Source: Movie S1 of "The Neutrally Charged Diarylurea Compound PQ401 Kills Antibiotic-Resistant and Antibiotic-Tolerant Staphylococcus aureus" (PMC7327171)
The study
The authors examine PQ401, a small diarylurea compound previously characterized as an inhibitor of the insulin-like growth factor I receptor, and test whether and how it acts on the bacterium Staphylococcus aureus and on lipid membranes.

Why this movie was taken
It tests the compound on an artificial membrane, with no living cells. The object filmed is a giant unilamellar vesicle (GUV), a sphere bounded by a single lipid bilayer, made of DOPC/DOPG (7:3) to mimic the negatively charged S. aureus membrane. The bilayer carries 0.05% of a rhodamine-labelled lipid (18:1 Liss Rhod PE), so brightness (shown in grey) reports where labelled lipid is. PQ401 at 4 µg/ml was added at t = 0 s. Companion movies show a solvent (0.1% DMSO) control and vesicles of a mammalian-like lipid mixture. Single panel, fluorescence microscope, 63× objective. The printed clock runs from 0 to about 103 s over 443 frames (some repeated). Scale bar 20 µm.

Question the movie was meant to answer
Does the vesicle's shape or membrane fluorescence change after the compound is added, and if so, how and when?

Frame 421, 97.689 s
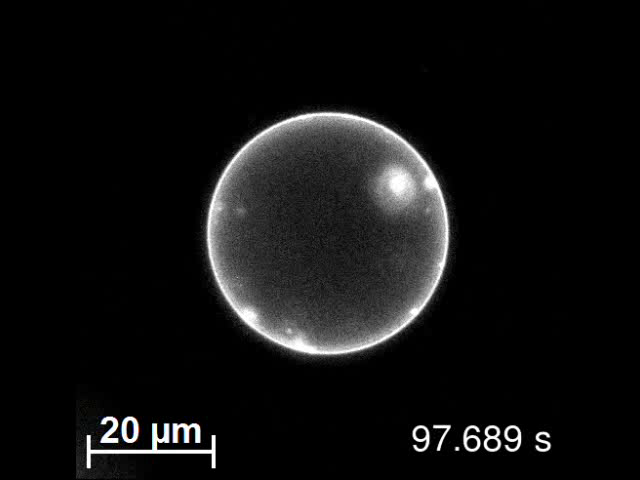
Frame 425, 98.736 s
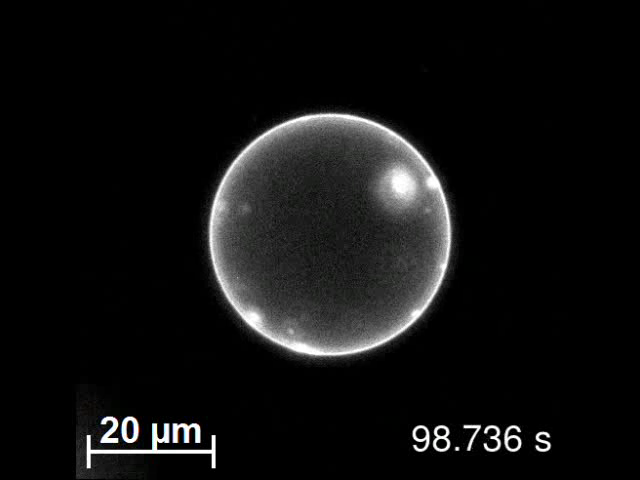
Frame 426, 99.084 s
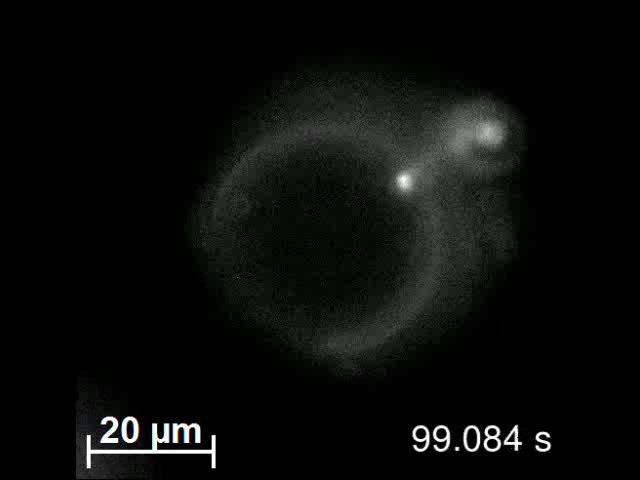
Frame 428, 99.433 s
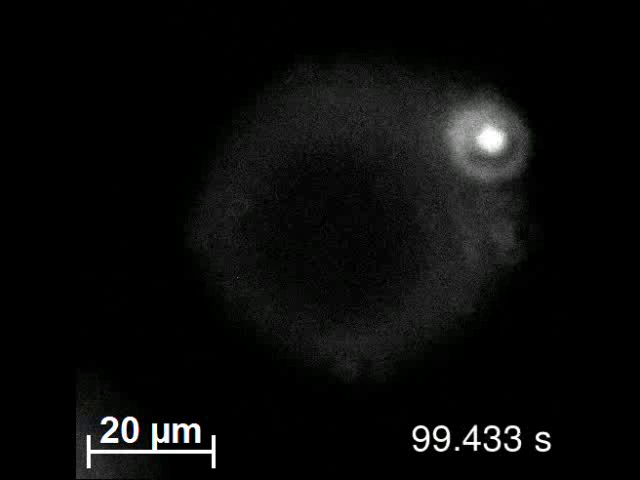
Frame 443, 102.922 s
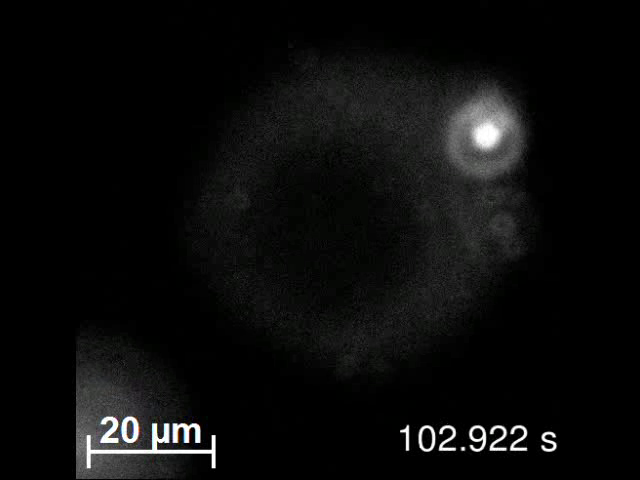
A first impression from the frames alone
Rupture throws or gathers lipid along the bearing of the largest pre-existing lipid site. Seen: just before rupture the large patch sits near the upper-right rim. In the rupture frame a compact focus lies at that spot, joined by haze to a blurred body beyond the old rim. Afterwards nearly all compact bright lipid is in that outer body, on almost the same bearing from the old vesicle centre. Inference: the patch may be the anchor to which the retracting sheet gathers, or a weak point where the rupture began and from which lumen outflow carried it outward. One event could align by chance.

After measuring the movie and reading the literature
Bursting vesicle's remains land on one side
In the one artificial membrane bubble that was seen to burst after drug treatment, the largest bright lipid clump ended up outside the old outline in nearly the same direction, and the rest of the torn membrane was shifted that way too; the hole itself was never seen and the cause is untested.

What cannot be tested comes first. Only 1 rupture is available, in 1 of 5 vesicle movies; none of the other 4 ruptures. The pore is not resolved and there is no depth information. Everything about cause is inference from one event.

The first reader's description holds. Before rupture the largest lipid patch sits at 0.74 vesicle radii, bearing about 36 degrees. In the rupture exposure (frames 426-427 are repeats) a focus lies within about 4 px of it, a bright bridge runs outward, and a second peak lies at 1.58 radii, bearing 33. The body then stays at about 1.57 radii, bearing 31-32. Its location held zero signal before.

'Gathers lipid' is not established. The body holds about 30% of remaining recorded light, nearer 15-20% after haze is removed. Its flux is lower than the patch's in a narrow aperture and about 1.35-fold higher in a wide one, with clipping and defocus affecting both. Most dye stays in a faint sheet.

What is added is that the sheet is displaced along the same axis. With the body sector and its mirror sector both masked, the brightness phase is 31-40 degrees and the side ratio about 1.4 within 1.22 radii; the perpendicular control is near 1, and shifting the centre changes little. Before rupture the bias was weak and opposite. The outer edge agrees, and the ring is nearly absent opposite. Since membrane retracts from a hole, this favours an opening at the lower left over a weak point at the patch, without excluding an outflow jet.

Frame 426 is probably a composite: in the DMSO movie, field motion within one exposure gives a sharp image plus streak. The focus and body are best read as earlier and later positions of the same material. The body's wide halo and settled vesicles suggest remains near the floor; one-sided spreading there would be ordinary, and heart-shaped patches are known. Against simple unrolling are the dark centre and a body position that fits neither hemisphere.

The patch-axis match has about a 3% chance of coincidence for a random bearing, but was chosen after viewing. The patch was mobile, against a fixed anchor.

The paper states aggregates, then rupture, and prints the eccentric body in Fig. 2B without discussing direction. The nearest paper opened describes bright clusters at the pore edge of exploding vesicles; collapse of PG-containing vesicles is also known. In a limited search I found no report linking an earlier aggregate to collapse direction. It is a real but modest observation in one vesicle.

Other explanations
1. Weak point at the patch, outflow carrying it away (about 22%). For: bearing match, outward travel. Against: a hole there should pull membrane the other way, yet the sheet is heavier on the patch side (1.4 to 1) and the gap is opposite. A jet dragging the sheet is not excluded.
2. Patch as anchor that gathers the sheet (about 10%). For: wide-aperture flux up about 1.35-fold. Against: narrow-aperture flux fell (clipped and defocused); the patch was mobile before and itself moved about 0.8 R; most dye stayed in the sheet.
3. Chance alignment of patch with a rupture axis set by flow, floor contact or another site (about 17%). The body and sheet are one event, so only one patch-axis match counts, n = 1; about 3% for a random bearing, but the finding was picked after viewing.
4. Separate object or display artefact (about 1%): zero signal beforehand, a bridge, and the same body in Fig. 2B.

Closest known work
PMC11481189 (passages opened), nearest: photo-oxidised GUVs explode with a bright spot at the pore edge that grows and ends as a lipid aggregate cluster, or with tubules that merge into one cluster. Same: fast collapse and a compact residue. Differs: oxidation; the spot forms at the pore, with no pre-existing patch whose bearing is compared. If that mode applies here it favours rival 1.
PMC8188222 (passages opened): PG-containing GUVs collapse after poration into buds and tubes from the pore rim within a few hundred ms. Same: anionic membrane, speed. Differs: field or detergent trigger, no link to a site.
PMC9097520 (passages opened): giant vesicles rupture on glass to circular or heart-shaped patches. Same: one-sided spread is a known form (inference). Differs: adhesion-driven, no drug aggregates.
PMC1861791 (could not be opened; title seen in a check's references): lead only for asymmetric rupture.
PMC7327171 (source, opened).
Left as new: only the shared bearing of a pre-existing aggregate, final clump and sheet displacement, in one vesicle.

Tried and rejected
Separate outer object: zero signal beforehand. Simple ghost of the intact vesicle in 426: the ring is broad, at 0.83-0.98 R, not a sharp rim at 1.0 R. Pure radial spreading: sheet not concentric. Gathering by flux: the two apertures disagree in sign. Half-plane ratio of 2.5-2.9 replaced by the symmetric-mask ratio of about 1.4. First landmark listing failed through a coordinate error and was redone; matching small sites before and after was not attempted, identities being ambiguous. Edge readings near bearings 220 and 300 catch scale bar or clock and were largely filtered. Side finding: radius fell from 120.8 to 118.6 px between frames 238 and 243 as the patch appeared, consistent with, not proof of, an earlier brief pore event.

